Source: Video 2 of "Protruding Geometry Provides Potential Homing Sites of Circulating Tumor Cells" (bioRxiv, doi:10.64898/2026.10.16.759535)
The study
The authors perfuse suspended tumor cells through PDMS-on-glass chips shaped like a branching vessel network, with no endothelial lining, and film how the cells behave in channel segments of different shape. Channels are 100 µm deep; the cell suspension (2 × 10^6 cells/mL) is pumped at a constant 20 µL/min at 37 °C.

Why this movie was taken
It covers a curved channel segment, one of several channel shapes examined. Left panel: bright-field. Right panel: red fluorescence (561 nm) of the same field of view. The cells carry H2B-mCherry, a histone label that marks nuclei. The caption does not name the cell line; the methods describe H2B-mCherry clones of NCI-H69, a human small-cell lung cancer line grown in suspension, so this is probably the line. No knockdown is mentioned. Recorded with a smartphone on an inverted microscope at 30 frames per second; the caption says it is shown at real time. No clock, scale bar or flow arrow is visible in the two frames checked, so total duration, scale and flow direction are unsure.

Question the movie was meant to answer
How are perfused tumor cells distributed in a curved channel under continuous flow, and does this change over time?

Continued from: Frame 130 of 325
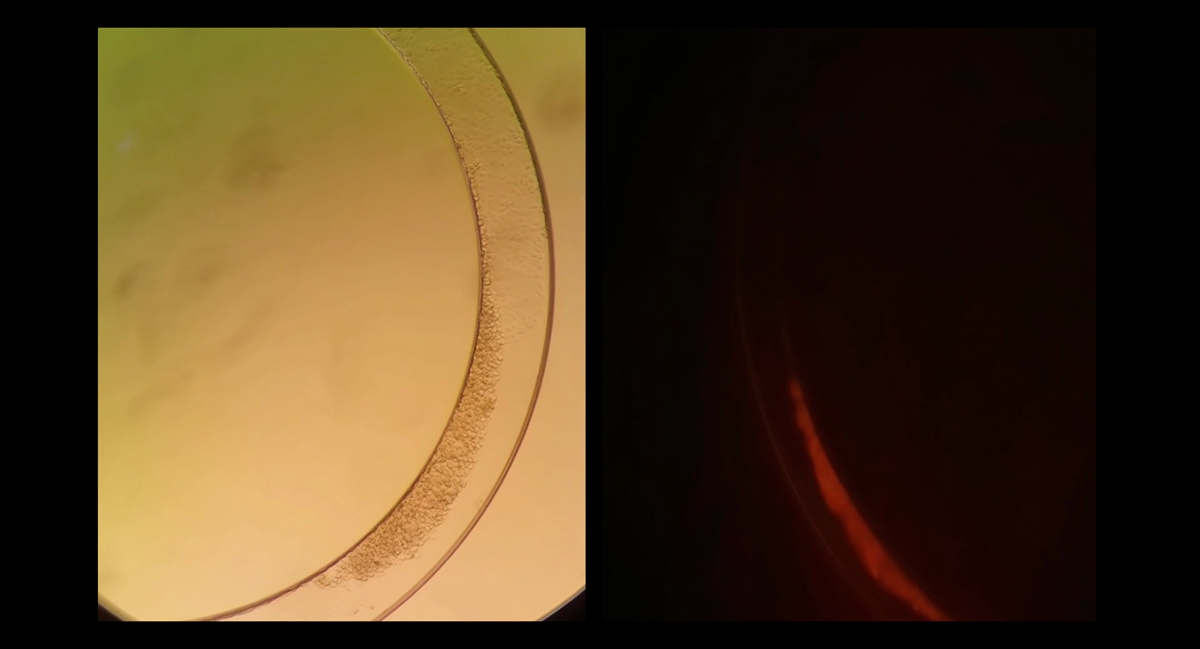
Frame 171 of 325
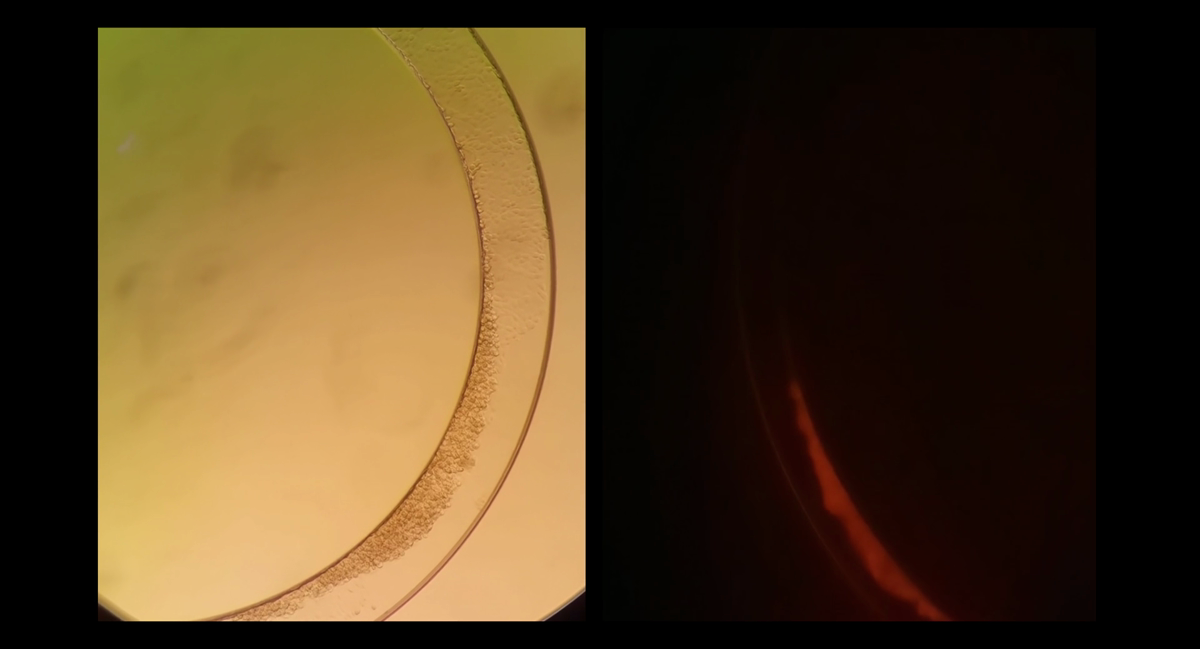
The bright-field tumor-cell aggregate is held against the inner wall, and flow is slowly shearing it. Over about 1.1 s at the stated rate, cells touching the wall stay where they are, while cells farther into the lumen slide downstream by one to two cell diameters, more the farther out they lie. This gradient, with neighbours kept in contact, is how a soft, cohesive mass yields when it is anchored on one side and dragged on the other. It settles the question of transit and shows that fluid is moving past it, from the upper bend toward the lower.

Then, in a single frame, the blunt downstream end is replaced by a tail of cells reaching farther along the inner wall, and the lumen-side layers no longer match. Cells along the wall do match, so this is the same aggregate after a cut in the recording or a sudden slip.

The H2B-mCherry aggregate keeps its tip. At about 5.4 s a lump of cells comes to stand out farther into the lumen, although the labelled area does not grow, so cells already there probably regrouped. Both panels now show retention at the inner wall.

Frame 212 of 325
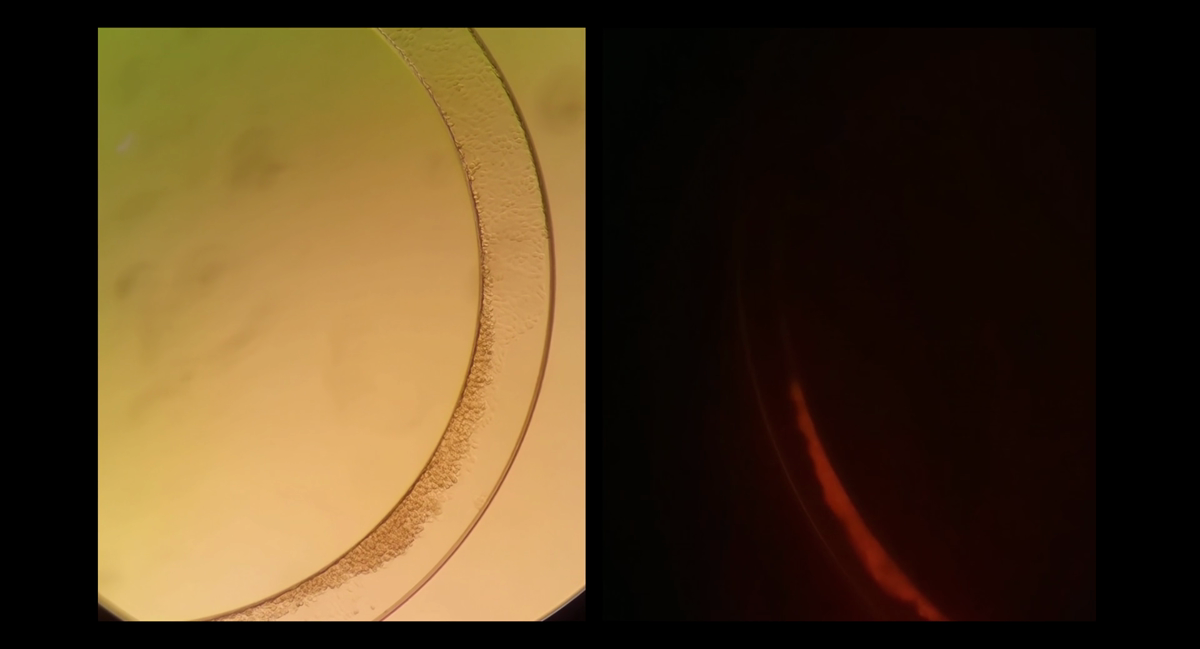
A lump of labelled cells is torn loose from the aggregate. It creeps downstream along the lumen-facing edge for more than a second, leaning farther into the flow. At about 6.9 s at the stated rate it smears downstream within one frame and is gone by the next, leaving a flatter edge. The rest of the H2B-mCherry aggregate keeps its upstream tip and most of its width. A slow creep followed by sudden release is what to expect when drag overcomes the last contacts between a protruding lump and its neighbours.

The bright-field aggregate is sheared in the same way. It changes abruptly once, at about 5.9 s, probably through another cut. After that its outermost cells slide downstream by two to three cell diameters, while those at the wall move by less than a tenth of one, and its upstream part thins from the lumen side. Cells in the lumen-side layers take the most drag and have the fewest neighbours to hold them.

This corrects my description of the labelled aggregate as nearly steady: it is slowly remodelling and can shed cells. Both creep and release mean that flow continues past both aggregates, so a stall no longer fits.

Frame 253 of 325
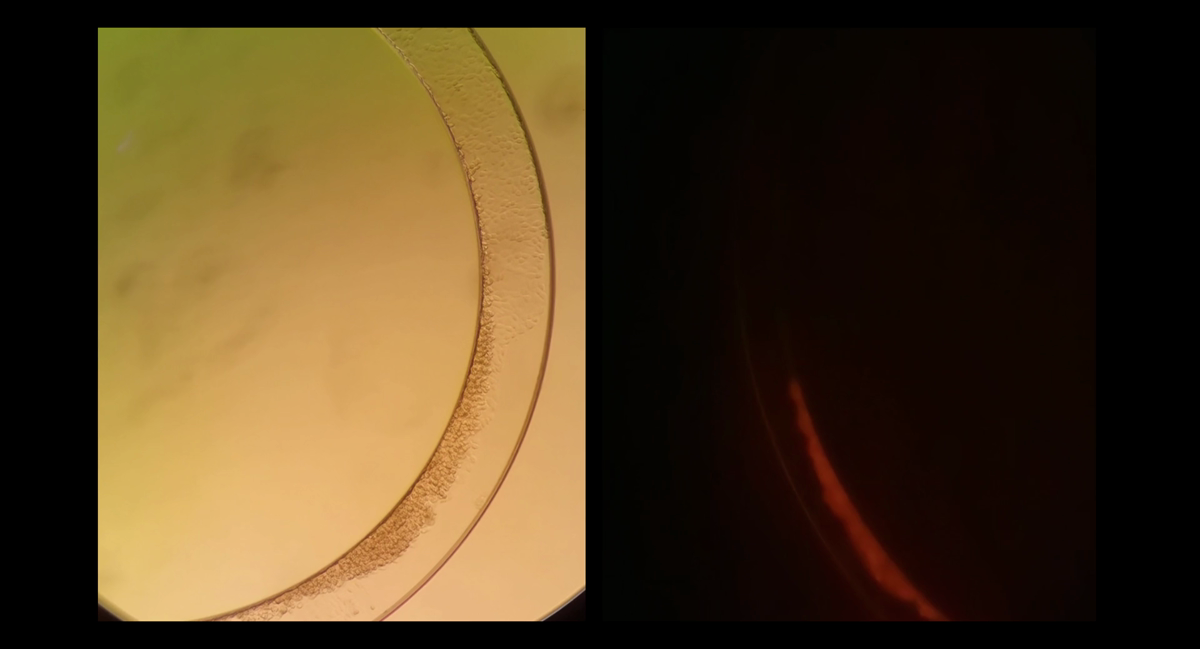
The bright-field aggregate keeps flowing slowly over itself. Over about 1.4 s at the stated rate, its wall cells and the bodies on the floor stay put, while its outermost cells slide downstream by about one cell diameter and the layers between move by less. Its width hardly changes. The ragged shoulder is therefore being carried along as cells exchange or stretch contacts with their neighbours. This is half the pace or less of the previous interval, which fits a lower mass that catches less drag and has lost its loosest cells, although weaker flow would also slow it.

The H2B-mCherry aggregate has come closer to rest. It keeps its upstream tip and almost the same width, and its remaining lumen-facing lumps show no measurable creep after the earlier lump broke away. The remaining cells are probably those best held by cell–cell adhesion and wall contact.

No passing cell is visible in either panel, but the layered creep shows that drag is still acting in bright-field. The inner-wall bias persists in both panels, without new recruitment.

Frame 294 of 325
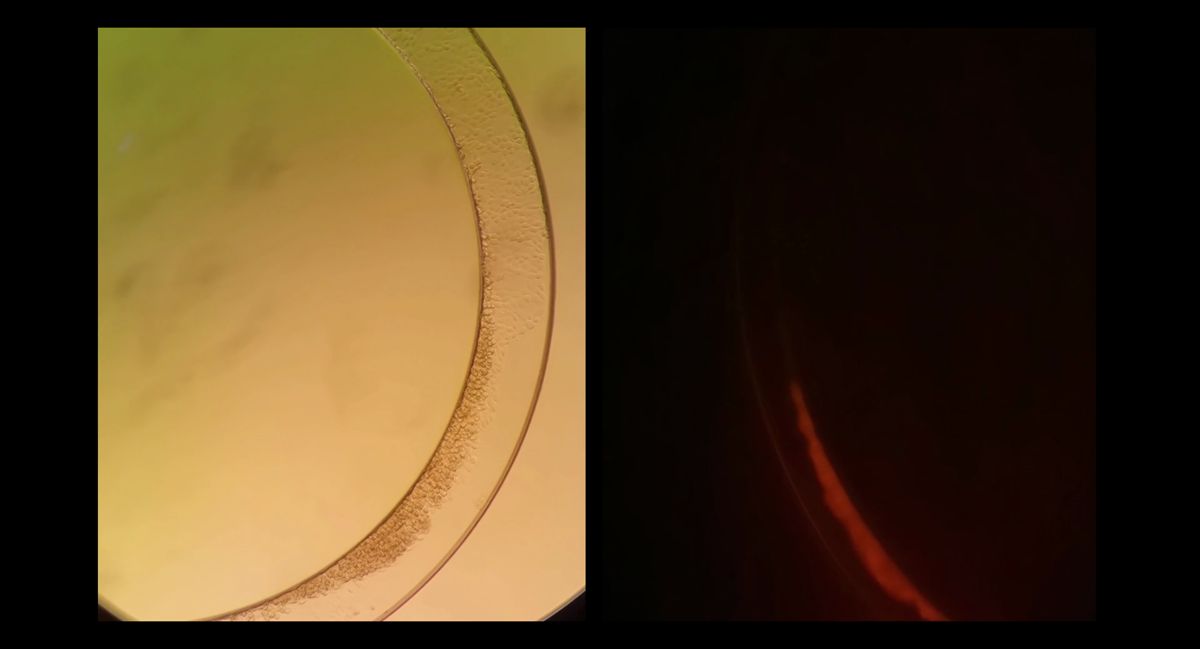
Both tumor-cell aggregates stay lodged on the inner wall with no clear net loss, but the bright-field one is still deforming under flow. Over about 1.4 s at the stated rate, its outermost cells creep downstream by a bit more than half a cell diameter while those at the wall barely move, a slower version of the same shear. The shoulder rides along with them. The mass thus behaves like a very viscous or viscoelastic body, with contacts that give gradually and do not snap. The H2B-mCherry aggregate keeps its upstream tip, its lumen-facing lumps and its width.

Lasting retention says something about the inner-wall bias. Flow around a bend can shift the paths of suspended cells, but it would keep carrying them downstream. Secondary flow should also be weak at this pump rate. Held cells therefore need resistance to drag, probably wall contact for the inner layer and cell–cell adhesion for the rest, which matches the still wall cells and sliding outer ones. No suspended cells are seen in the open outer lumen, so there is no recruitment in this interval.

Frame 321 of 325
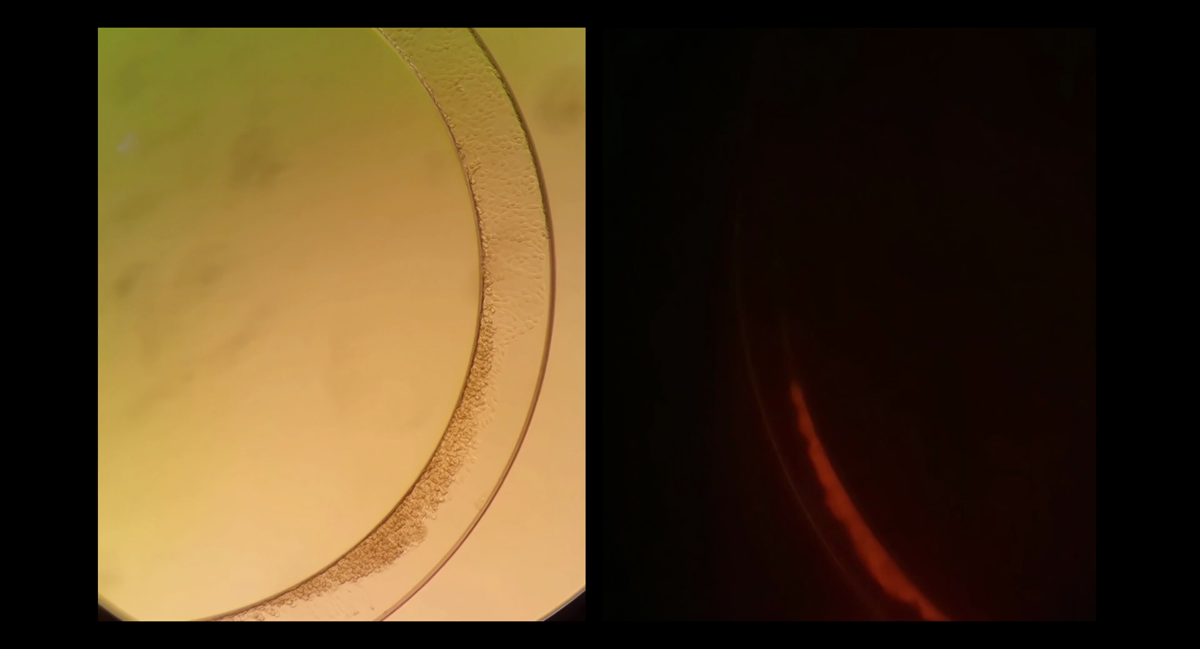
Both tumor-cell aggregates remain held on the inner wall, with no visible gain or loss over about 0.9 s at the stated rate. In bright-field, the upstream row of wall cells and the small bodies on the upstream floor stay put, while the outermost cells of the aggregate still creep downstream by about half a cell diameter. Slow shear therefore continues, and with it flow. The H2B-mCherry aggregate keeps its upstream tip, lumen-facing lumps and width.

For the question asked, the distribution changed from cells in transit to a one-sided mass on the inner wall. It was sheared and thinned, and has since nearly stabilised while the outer lumen stayed open. Cell–cell adhesion and wall contact probably retain what is left, since this chip has no endothelium to capture cells. Why the inner side is favoured remains unsettled: the bias rests on two aggregates, probably in two bends, and their build-up was not seen.

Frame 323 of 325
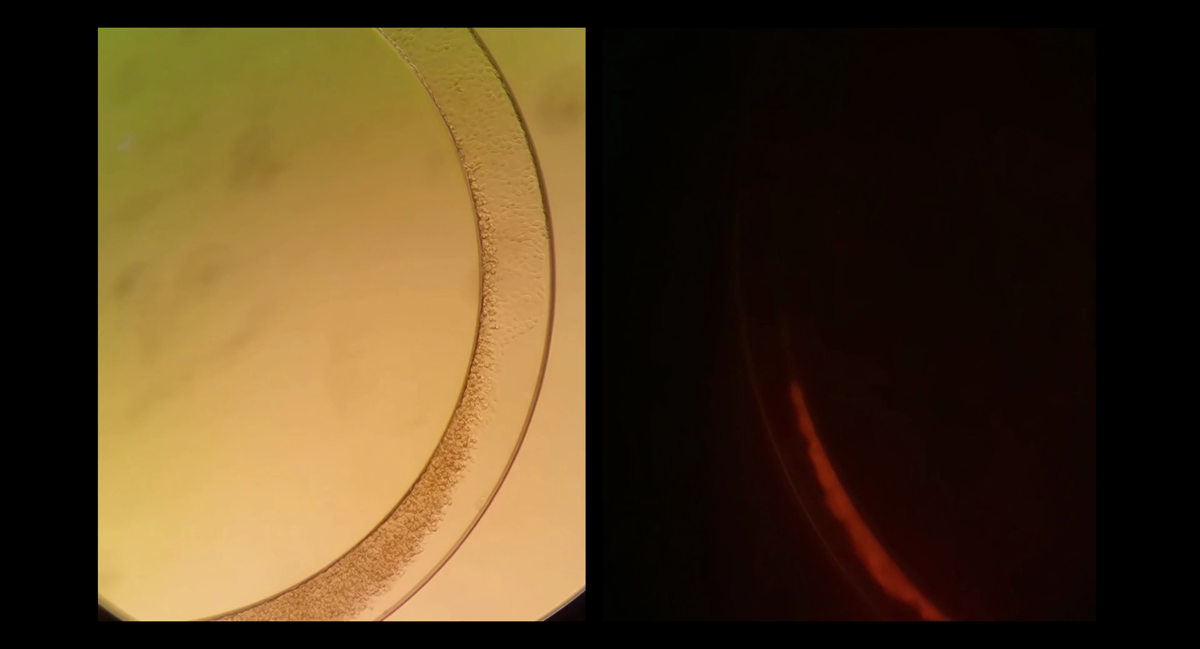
A surge of tumor cells has just swept through the bright-field bend, and the inner-wall aggregate comes out of it larger. For one frame, cells smear into streaks along the channel, filling the outer lumen while the wall-side cells stay comparatively sharp. By the next frame the outer lumen is clear again, the upstream row of wall cells is thicker, and the downstream mass is broader, with its old shoulder gone.

The aggregate can therefore gain cells as well as lose them. Passing cells probably lodge against cells already held, through cell–cell adhesion, so the aggregate can seed its own growth. Rearrangement of existing cells may contribute. Such packing in about 67 ms is implausible, so the recording probably skips time or is sped up.

Small bodies upstream largely keep their places, so they are probably stuck to the chip. The H2B-mCherry aggregate does not respond, again indicating that the panels are not synchronous.

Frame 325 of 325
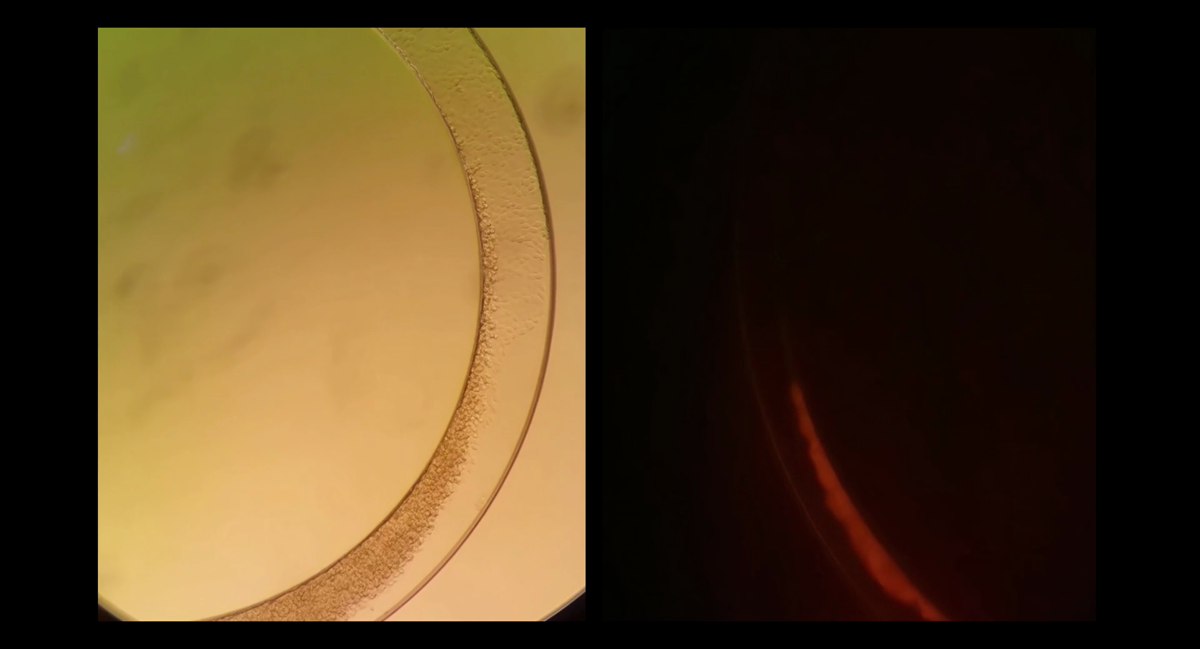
A second group of tumor cells has swept past the inner-wall aggregate without enlarging it. In bright-field the group appears for one frame as a smooth streak several channel widths long, confined to the open outer lumen, then is gone. Flow therefore persists beside the aggregate, which occupies the inner side and probably funnels traffic through the remaining gap.

The upstream wall cells keep their places, while the broad downstream part ends slightly narrower on its lumen side. The passing cells or faster flow probably stripped or pressed down loosely held edge cells. This tempers my suggestion that the aggregate seeds its own growth: passage alone does not guarantee capture, and gain and loss may alternate. Small bodies upstream also stay put, so they are firmly stuck.

The H2B-mCherry aggregate does not change. The movie ends with cells retained at the inner wall under continuing flow, at least in bright-field, but does not show why that side is favoured.

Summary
Suspended tumor cells, probably NCI-H69, travel through the bend as clusters, from the upper end toward the lower. With no endothelium, retention depends on cell–cell adhesion and wall contact, opposed by drag. Times assume the stated 30 frames per second, though abrupt jumps suggest cuts.

In bright-field, several clusters pass within about 0.3 s without lodging, and more cells cross at about 2.2 and 4.3 s. After a probable cut at 2.6 s, cell-sized bodies cover the upstream floor. In fluorescence, an H2B-mCherry-labelled group fills the bend at about 1.3 s and becomes a band held against the inner wall. It thins quickly, then slowly, loses a protruding lump at about 6.9 s and is then nearly stable.

In bright-field, a packed inner-wall aggregate appears at about 4.3 s and gains a downstream tail in a single frame at 5.5 s. Its wall cells stay put while its outer layers slide downstream, ever more slowly, until a surge near 10.7 s leaves it larger. Another group passes through the outer lumen at the end without enlarging it. The panels are not synchronous and, given their different curvature, probably show two bends.

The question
Cells become distributed unevenly: they are retained along the inner wall while the outer lumen stays open. This changes over time, from clusters in transit (frames 1–39) to one-sided retention (40 onward in fluorescence, 130 in bright-field), shear and partial loss (to about 212), slow creep with little net change (213–321), then renewed growth (323) and slight trimming (325) in bright-field. The movie answers partly. The inner-wall bias is clear and persistent in both panels, but rests on two aggregates. Their build-up is missing and the time base is doubtful. Flow past them is supported by passing cells, layered creep and the lost lump, but the cause of the bias is not shown. In slow bends shear tends to be higher at the inner wall, as in modelled curved microvessels [PMC11163055], so slow inner flow is not an obvious explanation.

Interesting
1. Both aggregates sit where something was already on the inner side: the labelled one starts at the beaded wall streak of frame 1, and the bright-field one covers a strip lined with small bodies (frame 122). Cells or matrix left earlier might have seeded them. Low to moderate confidence: the streak could be scattered light. Image a fresh chip before perfusion, then track single nuclei at high speed.

2. Between frames 178 and 212 the outermost bright-field cells slide two to three cell diameters while wall cells move less than a tenth of one, and the creep then slows. A labelled lump creeps, then tears off at frame 207. Wall contact may anchor the inner layer and cell–cell adhesion the rest. High confidence in the pattern, low in the molecules. The study's knockdown movie is captioned as showing less accumulation without the desmosomal cadherin DSG2 or integrin β3; filming both knockdowns in this bend, at stepped flow with tracer beads, would show which layer fails.

3. After the surge, the row of wall cells upstream is thicker (frames 253 and 325), so held cells may capture passing ones and extend the aggregate against the flow. Moderate confidence in the thickening, low in capture, because rearrangement or a cut could contribute. Perfuse a second population with a different nuclear label and see where it lodges; reversing flow would test whether growth switches ends.

